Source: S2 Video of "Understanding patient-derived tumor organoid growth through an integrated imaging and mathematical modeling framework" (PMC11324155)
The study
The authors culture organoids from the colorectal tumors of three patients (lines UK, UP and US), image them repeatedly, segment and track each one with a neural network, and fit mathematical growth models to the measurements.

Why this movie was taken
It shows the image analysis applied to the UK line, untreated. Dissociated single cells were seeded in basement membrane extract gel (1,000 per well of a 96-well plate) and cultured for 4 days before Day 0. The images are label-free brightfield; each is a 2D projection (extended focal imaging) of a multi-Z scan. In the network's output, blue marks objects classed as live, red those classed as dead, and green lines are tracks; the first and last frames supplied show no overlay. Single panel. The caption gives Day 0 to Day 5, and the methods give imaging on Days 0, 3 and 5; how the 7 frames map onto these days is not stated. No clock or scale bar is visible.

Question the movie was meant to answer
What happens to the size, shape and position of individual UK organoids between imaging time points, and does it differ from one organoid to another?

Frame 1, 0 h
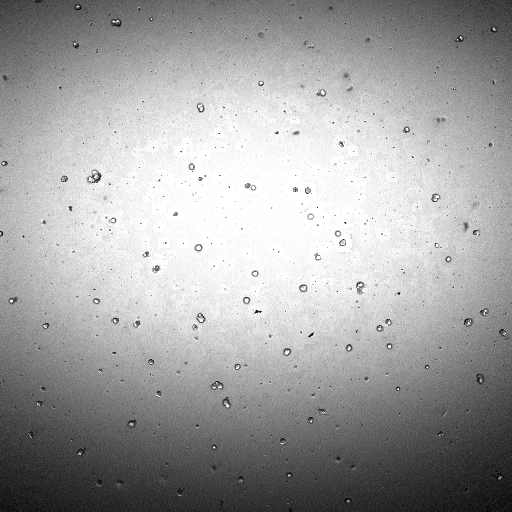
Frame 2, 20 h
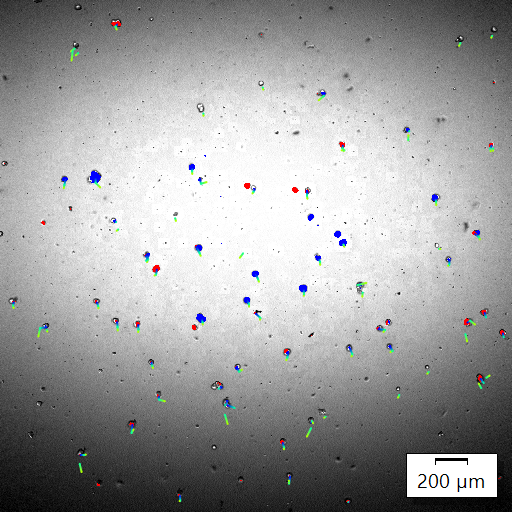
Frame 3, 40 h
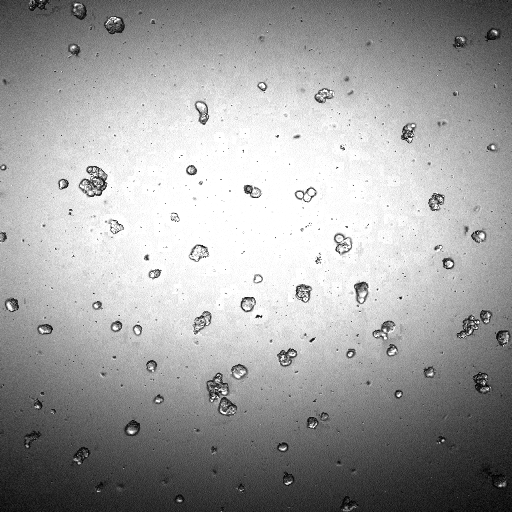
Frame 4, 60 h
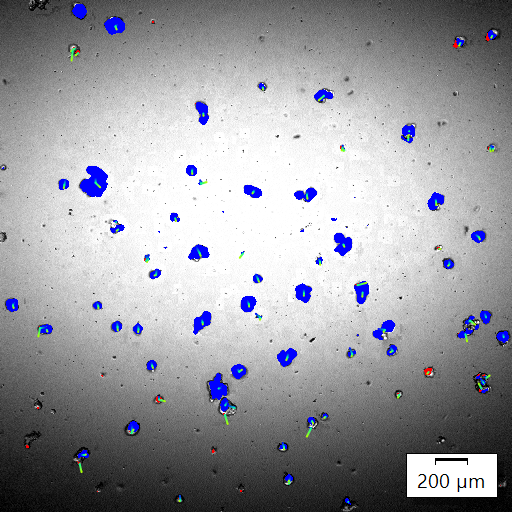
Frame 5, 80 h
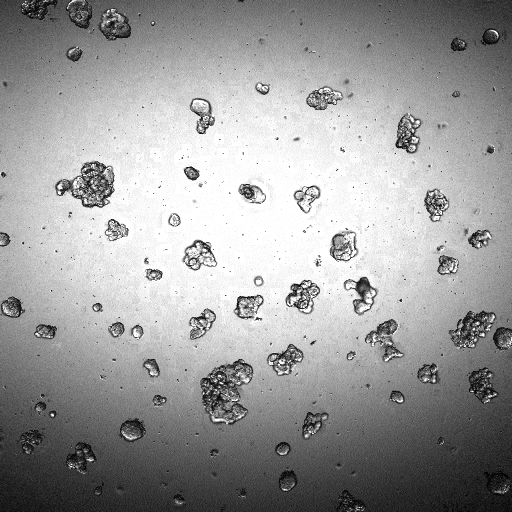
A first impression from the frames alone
Rank inversion: two of the smallest starting bodies outgrow a larger neighbour that stalls. Seen: two very small bodies in the first scan (by eye about 25 µm, near single-cell size) keep enlarging through both later scans. One becomes a lobed organoid of roughly 140 µm, the other a body of roughly 85 µm. A smooth body nearby starts larger (about 40 µm), reaches only about 50-60 µm and nearly stops. Inference: size after four days of culture does not fix later growth. The small starters may be late-awakening or slowly established but highly clonogenic cells, while the larger one has exhausted its growth or differentiated. A growth model based only on current size would not predict this crossing of ranks.

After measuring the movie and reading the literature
Two tiny tumour organoids overtake a larger neighbour
Two colon-tumour organoids that were among the smallest at the first scan grew past a neighbour that began larger and then stopped; this is real, but it fits the ordinary spread in start time and growth rate that the source paper already models.

In one well, two of two named tiny organoids overtake the one named larger neighbour. The movie holds three real scans, labelled Day 0, 3 and 5 in the paper's Fig 3A; its last frame repeats the fifth. Diameters are 29, 78 and 135 µm for the right body, 31, 60 and 91 µm for the left, and 50, 67 and 60 µm for the neighbour. Inert specks scatter by 17-20%, so the growth is real, while the neighbour's slight final shrinkage is within error. No merging partner is visible.

What cannot be tested comes first: three scans do not separate a late start from fast division, and no marker shows stemness, differentiation or death.

The crossing is not a general rule. Across 34 hand-checked UK organoids, start size still predicts final size (Spearman 0.53), though not diameter fold growth (rho -0.20, p=0.25). Of 261 clearly unequal pairs, 59 swap order and 29 swap strongly. Shuffling growth factors gives 15% and 5%, against 23% and 11% observed; removing the right-hand body leaves 17% and 6%. The contrast is also helped by the choice of neighbour: all seven clearly smaller starters overtake it, whereas the left body passes only 6 of 24 larger starters. Similar small starters occur in US; UP shows one modest case.

The favoured explanation is a late start at an ordinary to high rate, with early arrest of the neighbour. Gompertz fits put the small bodies' start about 0.5 and 1.2 days before Day 0, with rates inside the published UK spread. These fits are exact by construction and sensitive to half a pixel. The right body has the highest rate in both intervals, so faster division probably contributes.

The source paper already models variable dormancy, rate and carrying capacity and describes UK catching up as a population; it reports no clear effect of well position. The figures viewed do not plot individual crossings. The nearest independent result is 1740 patient-derived organoids whose baseline size did not correlate with growth. What remains here is an example.

A tentative side point concerns the analysis. In this field the network coloured 5 of 6 small starters dead at a later scan, against 2 of 28 others; among growing organoids in similarly dim background it was 4 of 4 against 2 of 10. The cuts were post hoc, some calls rest on few pixels, one small body truly plateaus, and repetition in US and UP was not measured. It would need the exported object table.

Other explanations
1. Faster cycling of A without a late start (about 20%): top rate in both intervals, though the second is close to the next (0.73).
2. Merging or aggregation into A or B (about 5%): no suitable neighbour in scans 1 or 3; events between scans are unseen. The paper itself names early aggregation as an alternative.
3. Depth or focus makes A and B look tiny on Day 0 (about 4%): edges are sharp in extended-focus projections; not testable without Z stacks.
4. Swelling rather than cell gain (about 4%): area cannot count cells; A becomes lobed, against simple cyst swelling.
5. Low-density (Allee-type) slow start, named by the paper: would look like a delay; not separable here.
6. C dying rather than size-limited or differentiated: cannot tell. Its outline roughens but the network calls it live. Two others plateau smooth (45>65>66, 49>65>71 µm).
7. Drift or identity swap: rejected by registration.
Position in the well as a cause: not tested here; the paper reports no clear relation (S7).

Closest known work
Nearest: PMC8956720 (opened): 1740 tracked patient-derived cancer organoids from 22 colorectal lines; baseline size uncorrelated with change in diameter over 48 h (R2=0.023), growth heterogeneous. Same: start size does not set growth. Left over here: two individual crossings starting near single-cell size over 5 days, an example rather than a new principle. (Its mouse organoids did show slower growth above 308 µm, larger than any start size here.)
PMC9883198 (keyword passages opened): single cells from colorectal cancer organoid clones make small or large spheroids; small-type clones lag as xenografts then catch up. Differs: endpoint and serial cloning.
PMC6028508 (keyword passages opened): dormant colorectal cancer cells are differentiated yet clonogenic; a possible mechanism only.
PMC11324155 (source paper, opened): variable dormancy and growth rate.
PMC9645660, PMC10232988: search results only.

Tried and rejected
Uncurated tracking (74 UK objects) mixes in inert specks, inflating the start-final correlation to 0.77 and hijacking tracks such as debris 41; a hand-checked set was used. UP 48 and US 29 are false tracks. Raw gradient segmentation overestimated diameter by about 12 µm and was eroded. The negative correlation of start size with Day 0-3 rate (rho -0.49) is not used, since error in the first diameter creates it. Two attempts to count overlay colours in US and UP returned nothing; viewing the US overlay gave no count. The 33>88>121 body may include adjacent debris.

